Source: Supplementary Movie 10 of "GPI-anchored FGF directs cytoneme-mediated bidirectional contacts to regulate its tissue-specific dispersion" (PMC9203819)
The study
The authors examine how the Drosophila FGF Branchless (Bnl), made by a group of wing imaginal disc cells (the bnl source), reaches the neighbouring air-sac primordium (ASP), a tracheal epithelium that carries the Bnl receptor Btl. Both tissues extend thin signalling filopodia called cytonemes. Altered forms of Bnl are compared with the normal protein.

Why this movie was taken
It films living, ex vivo cultured larval wing disc tissue in which the source cells express Bnl:GFPΔC-TM, an engineered Bnl that lacks its last 40 amino acids and carries the transmembrane domain of mammalian CD8a instead. Red is mCherryCAAX, marking source-cell membranes (bnl-Gal4). Green is not explained in the legend but should be the GFP-tagged Bnl. The ASP and its cytonemes are unmarked. Single panel, 3D-rendered view in a box with tick marks; time interval 5 min; 24 frames; no clock printed. Scale bar 3 µm.

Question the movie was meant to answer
How do the cytonemes of source cells expressing this form of Bnl behave over time?

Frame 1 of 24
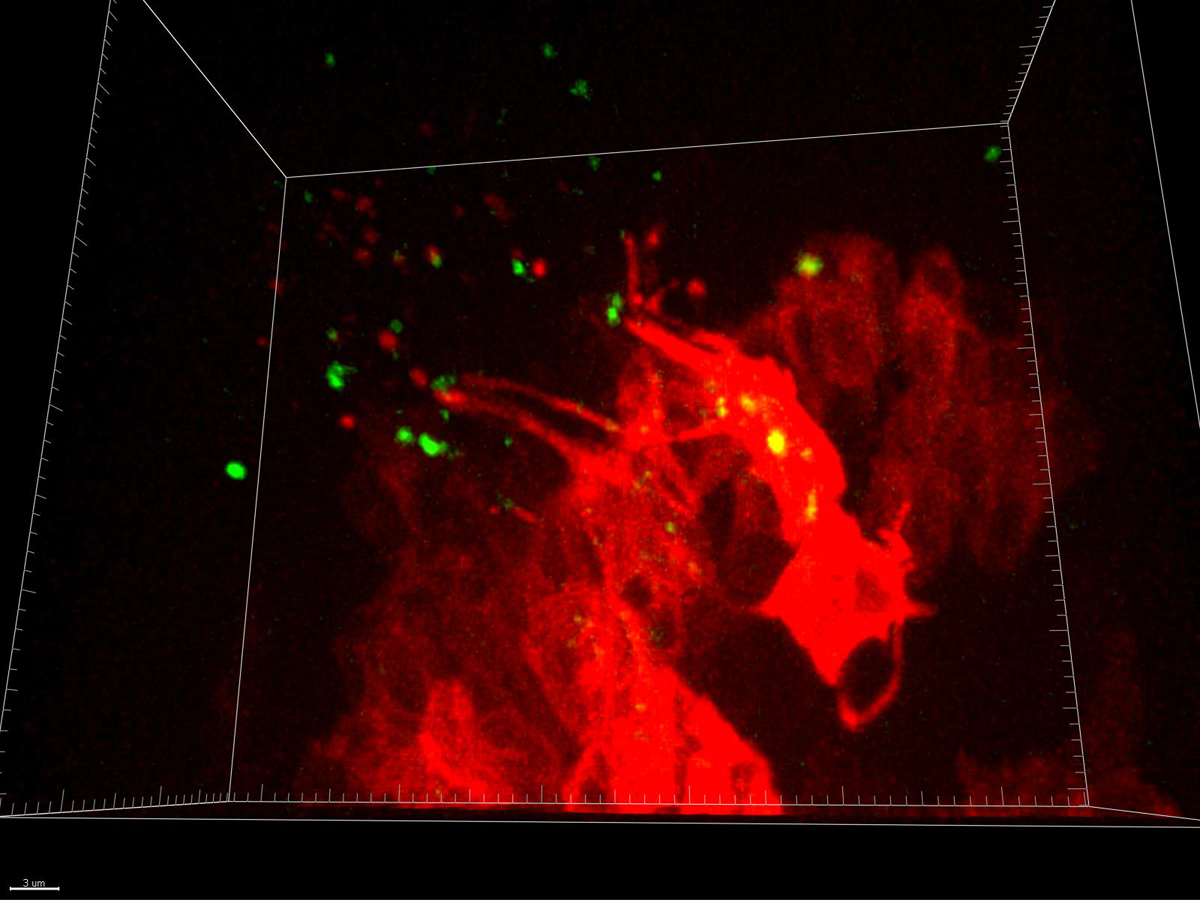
The wing disc's Bnl source cells are reaching out of their epithelium with cytonemes, membrane-marked by mCherryCAAX. Several slender processes, some paired, extend several micrometres from the source, mostly into the same unlabelled space. The ASP probably lies there, but it carries no marker, so contact cannot be confirmed.

In work on the normal system, source cells process Bnl and deliver it to the surface. ASP cells extend Btl-bearing cytonemes to collect it, and source cytonemes reach back, so the two tissues meet at contact sites. Normal Bnl is held on the source membrane by a GPI anchor added at its C-terminus. Here the CD8a transmembrane domain replaces that end, so the ligand should stay membrane-bound but be harder to release. The movie asks how cytonemes carrying it extend, retract or persist.

Bnl already sits in puncta within source cells, especially along one strongly labelled, elongated cell, probably in secretory or endocytic vesicles or surface clusters. Other puncta lie at or near cytoneme tips and well beyond them, among separate mCherry specks. These could be ligand and membrane taken up by the ASP, shed fragments, or cytonemes too thin to resolve. The elongated cell also bears short spikes and a looped process away from this space, so not all protrusions point one way.

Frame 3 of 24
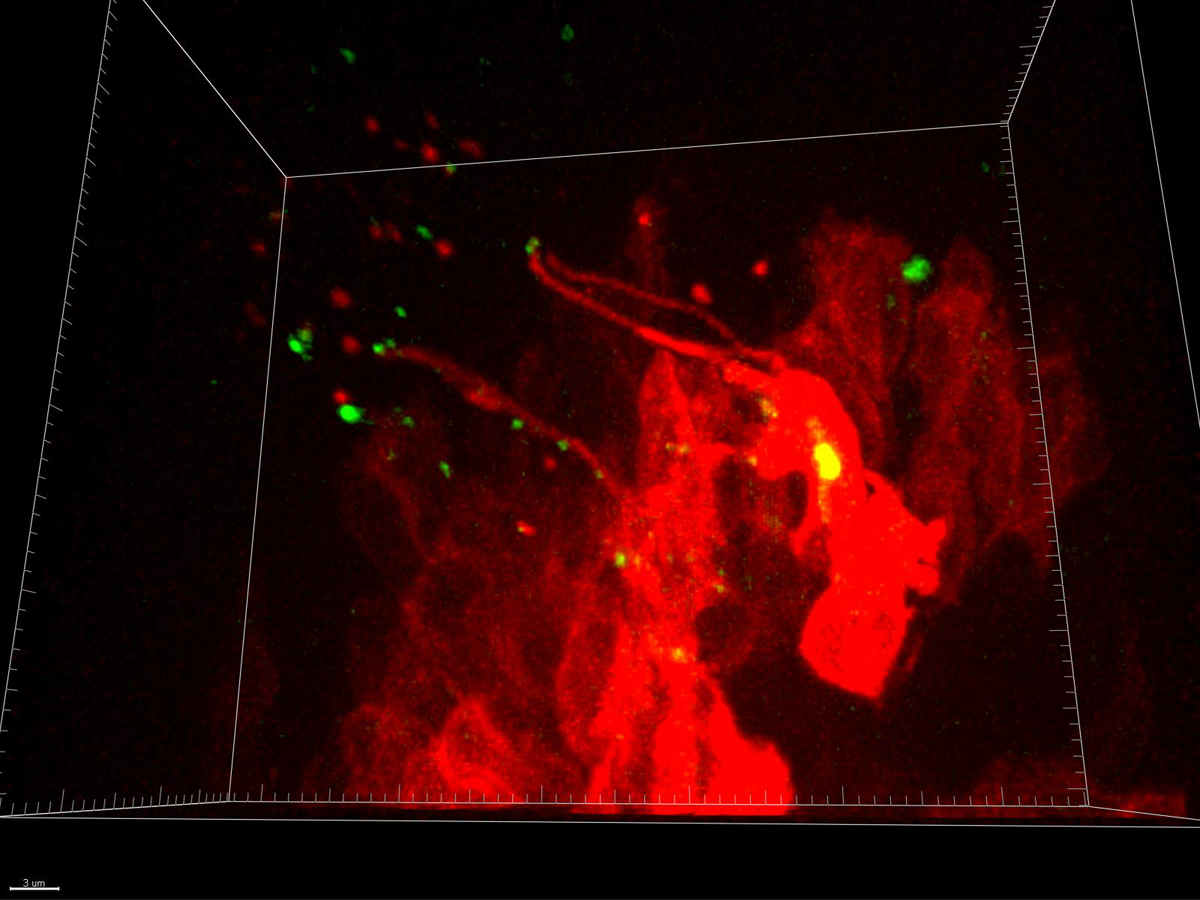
The source cells keep hold of their far contacts while their cytonemes lengthen. Over about 10 minutes the elongated cell draws its thick front out into two thin cytonemes that converge near a Bnl punctum, about 6 µm farther out than the punctum at its front began. A hooked extension beyond that point shows at 5 minutes and is gone by 10. The lower pair zips together into one broad strand with a swelling partway along, so two cytonemes now run side by side. Its tip still carries Bnl and moves about 4 µm outward, and more puncta lie along the shaft.

The nearest detached mCherry specks appear to shift outward only about 2 µm, while Bnl inside the elongated cell shifts the other way. Separation of the two tissues, with tips anchored to the unmarked side, probably the ASP, could stretch the cytonemes. The tips outrun the specks, though, so actin-driven growth or pulling at the tips probably contributes.

The cell's opposite end behaves differently: its loop folds against the body and largely disappears, and its spikes give way to blunt lobes, so these unattached protrusions turn over within minutes. Inside the cell, Bnl gathers into one larger cluster, perhaps by vesicles grouping or fusing.

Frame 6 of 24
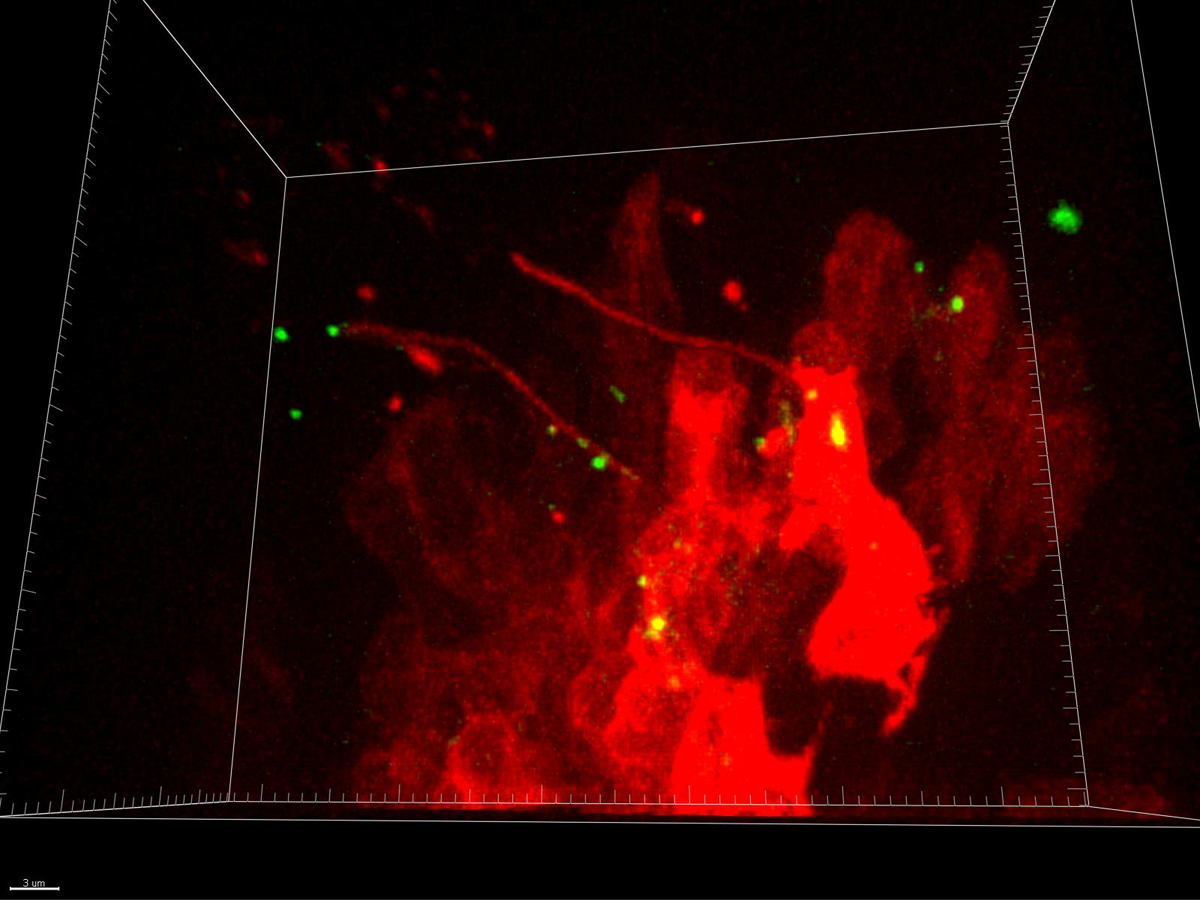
The two long cytonemes outlast their companions. From the elongated cell's converging pair, one withdraws within 5 minutes and is gone by 10, while the other keeps its tip near the same place as the cell's thick front pulls back. Its tip Bnl punctum separates and is lost from view by 15 minutes; release, uptake or movement out of view are all possible.

The lower cytoneme keeps Bnl at its tip and gains about 3 µm outward. Its brightest shaft punctum creeps about 2 µm toward the source, through slow retrograde transport or tissue drift. Its zipped partner splays away within 5 minutes and then shortens and rounds into a spindle-shaped swelling. By 15 minutes the spindle touches the main shaft at one end, and a faint thread runs from it back toward that shaft at the other. It is therefore probably a varicosity on a strand too thin to show along its length, rather than a loose fragment.

The elongated cell's rear sends out a process several micrometres long, which partly retracts and kinks within 5 minutes. This contrast fits stabilisation by contact, though the ASP remains unseen. Bnl clusters inside split and regroup, so the earlier gathering was not lasting fusion.

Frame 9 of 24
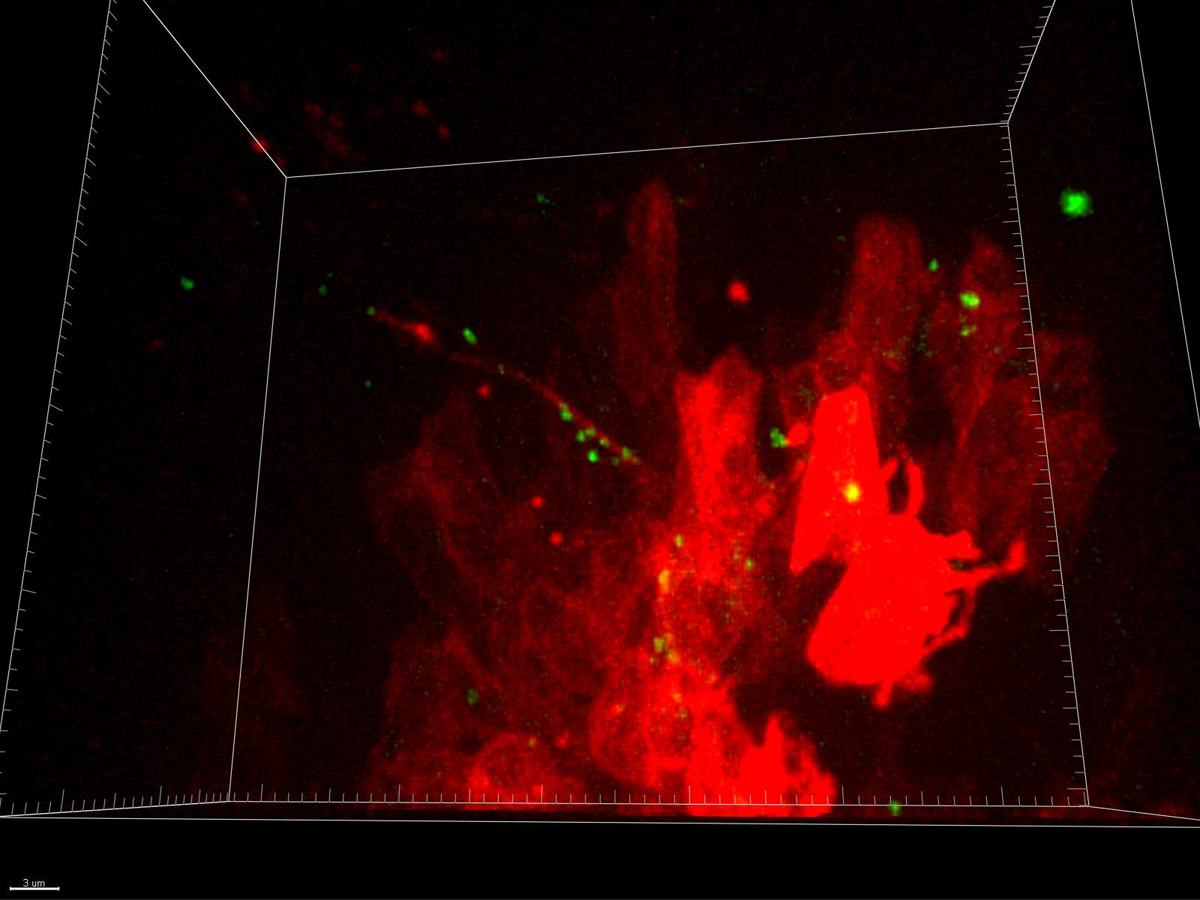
The elongated source cell gives up its long cytoneme. It loses roughly 7 to 8 µm in the first 5 minutes while its remaining shaft turns wavy, is down to a short fork at the cell's front by 10, and has a smooth front by 15. Loss from the tip back toward the cell points to letting go at the far end and retraction, probably by actin disassembly and rearward flow, rather than breakage. It follows loss of this cytoneme's tip Bnl, whereas the lower cytoneme still had tip Bnl; that fits ligand helping to hold a contact, but it is one case.

The lower cytoneme resolves into two strands sharing one tip region at 5 and 10 minutes, one of them carrying the spindle-shaped swelling. By 15 minutes the strand without it has faded beyond the fork, leaving a faint trace and a Bnl punctum beside the shaft. The swelling-bearing strand survives as the only visible far link, about 2 µm shorter. Its tip Bnl is dimmer, while several puncta line its source-proximal half, perhaps through delivery from the source, return from the tip or splitting of the bright punctum.

The elongated cell's main Bnl cluster moves a few micrometres inward during the retraction, and its rear grows thicker branched protrusions and a loop, so this cell remains strongly protrusive.

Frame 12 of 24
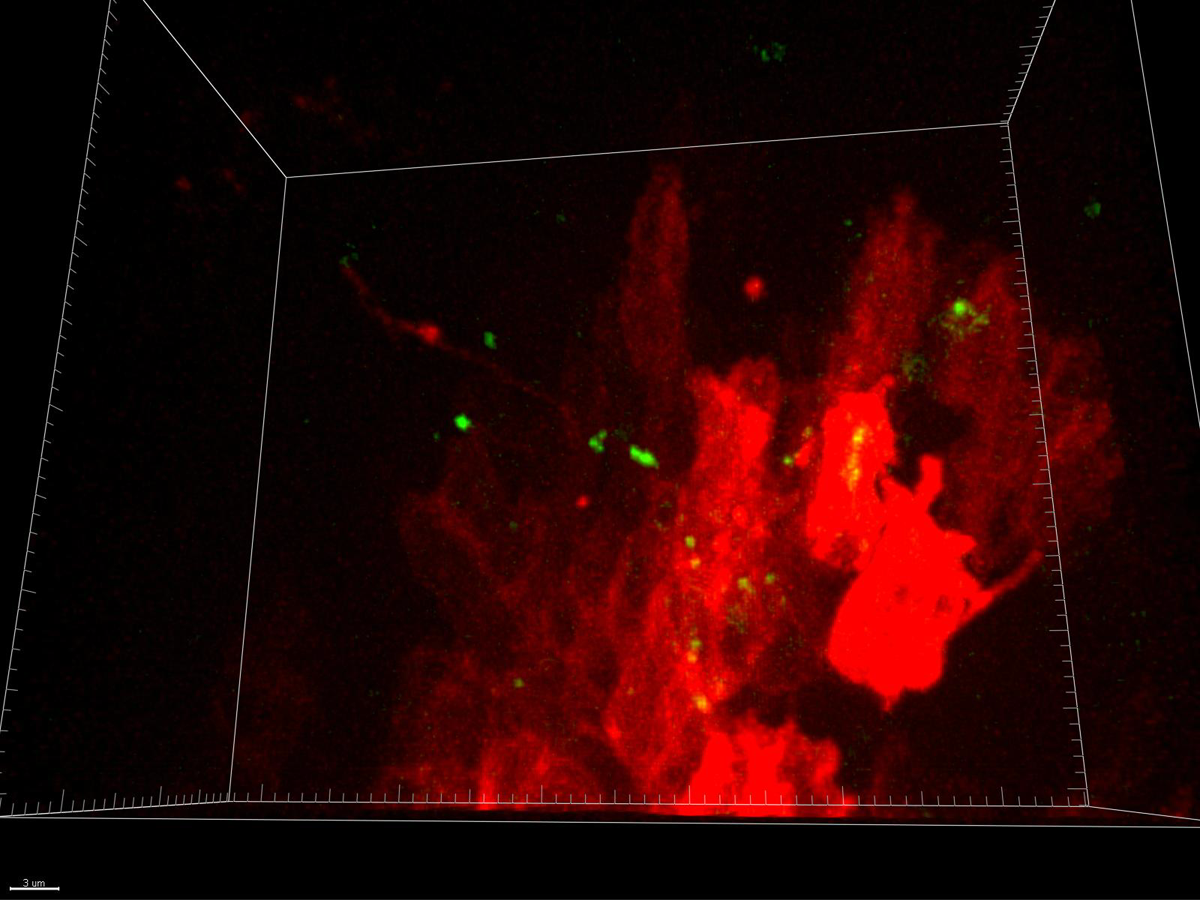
The lower source cytoneme extends again at its far end while its link to the source is drawn out thin. The stretch beyond the shaft swelling roughly doubles, to about 6 to 7 µm, mostly between 5 and 10 minutes, while the swelling barely moves. Whole-tissue drift cannot explain that; local actin-driven growth or pulling at the tip could. The tip carries a bright Bnl punctum at 10 minutes that has dimmed by 15, as ligand disperses, is taken up or shifts out of focus. From the swelling toward the source the shaft becomes faint but can still be followed close to the Bnl puncta at the source edge at 15 minutes, so the connection still holds. A thin, fairly straight link fits tension, though tension is not reported directly.

Nearer the source, the row of Bnl puncta gathers into two compact clusters. Another punctum, away from this shaft, moves about 3 µm outward in 10 minutes. A faint mCherry thread runs from it toward the source at 10 minutes and less clearly at 15, so it probably sits at the end of a second, very thin source cytoneme.

The elongated cell has not rebuilt its lost cytoneme. Its Bnl cluster spreads into a string, probably of separate vesicles, while its rear loop opens into a stub and its branches resolve into one straight process.

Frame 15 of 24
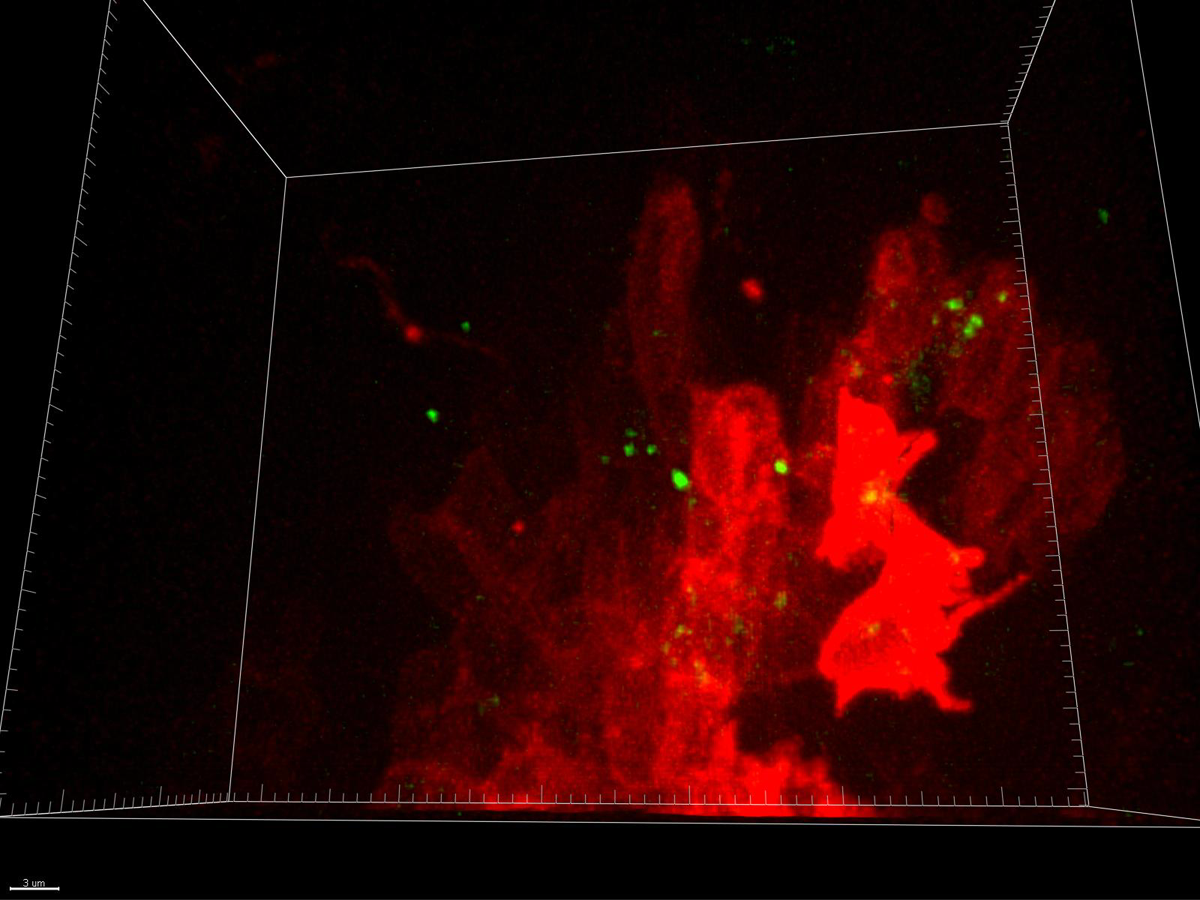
The lower source cytoneme appears to break, and its far part stays out without its source. Within 5 minutes the shaft, traceable close to the source edge before, disappears over a stretch of several micrometres. By 10 minutes the outer piece has a free end toward the source, about 5 to 6 µm behind the swelling, with a gap of roughly 9 µm to the nearest source-edge Bnl. The outer piece keeps its mCherry, so bleaching is a poor explanation, although a link too thin to see cannot be excluded. Its distal stretch, 7 to 9 µm long, curls and kinks as the link vanishes, as expected if tension has been lost. Its tip Bnl is no longer visible.

On the source side, the brightest Bnl punctum moves 2 to 3 µm inward, fastest in the first 5 minutes, while nearby source cells hardly shift. Recoil or withdrawal of the broken stump fits this well, though no stump membrane is resolved. The off-shaft punctum continues outward by about 2 µm, so uniform drift does not explain both.

The elongated cell's short side process, with Bnl next to its tip, withdraws by 15 minutes; the punctum stays at a neighbouring source cell's edge, perhaps deposited there or already belonging to that cell. A new spike forms near the elongated cell's front, and its smooth rear sprouts points in the last 5 minutes, so its cytoskeleton is still remodelling without rebuilding a long cytoneme.

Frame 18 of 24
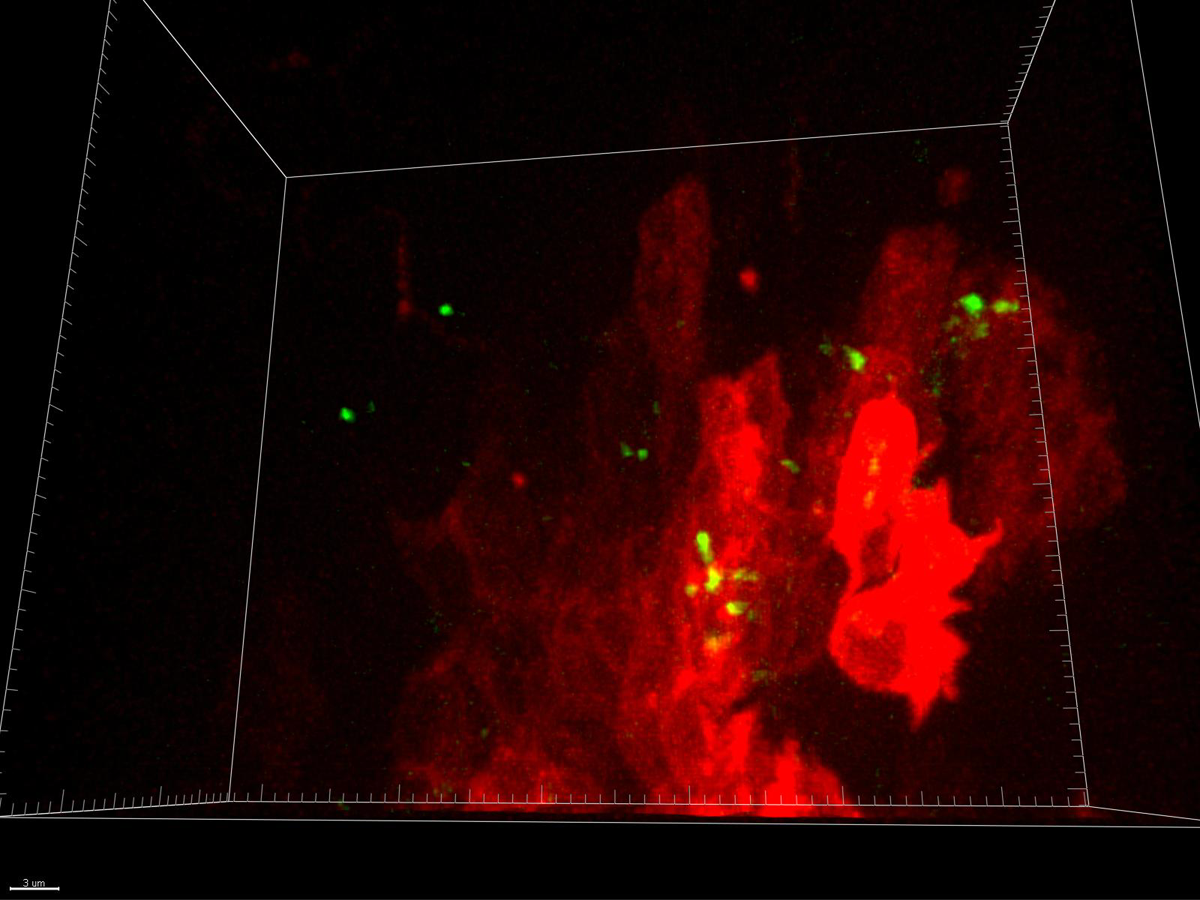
The outer piece of the lower cytoneme persists apart from the source, while Bnl moves in opposite directions around it. No shaft reappears across the gap. The piece's source-side end, about 5 µm long, bends and hooks at 10 minutes, as a free end would. Beyond the swelling a brighter stretch of about 5 to 6 µm turns sharply into a faint end, giving 8 to 9 µm in all, so the piece reshapes rather than shrinks. Its mCherry dims by 15 minutes, through thinning or focus. Something unmarked may hold it there; the ASP is the likely candidate but is not seen.

The off-shaft Bnl punctum travels about 5 µm outward, mostly in the first 5 minutes, while the swelling shifts only about 1.5 µm. This favours movement on a separate process over shared drift.

The brightest proximal punctum nearly stays put for 10 minutes, then disappears as an elongated one appears about 3 µm sourceward, above strengthening clusters in the central source cell. This may be ligand from the lost stump returning to the cell, though fresh secretory cargo could also brighten the clusters.

The elongated cell grows a hooked rear process by 10 minutes, then loses it and its long straight process within 5, leaving short spikes. Its front rounds up and a gap opens along its body, so actin remodelling stays fast without a new long cytoneme.

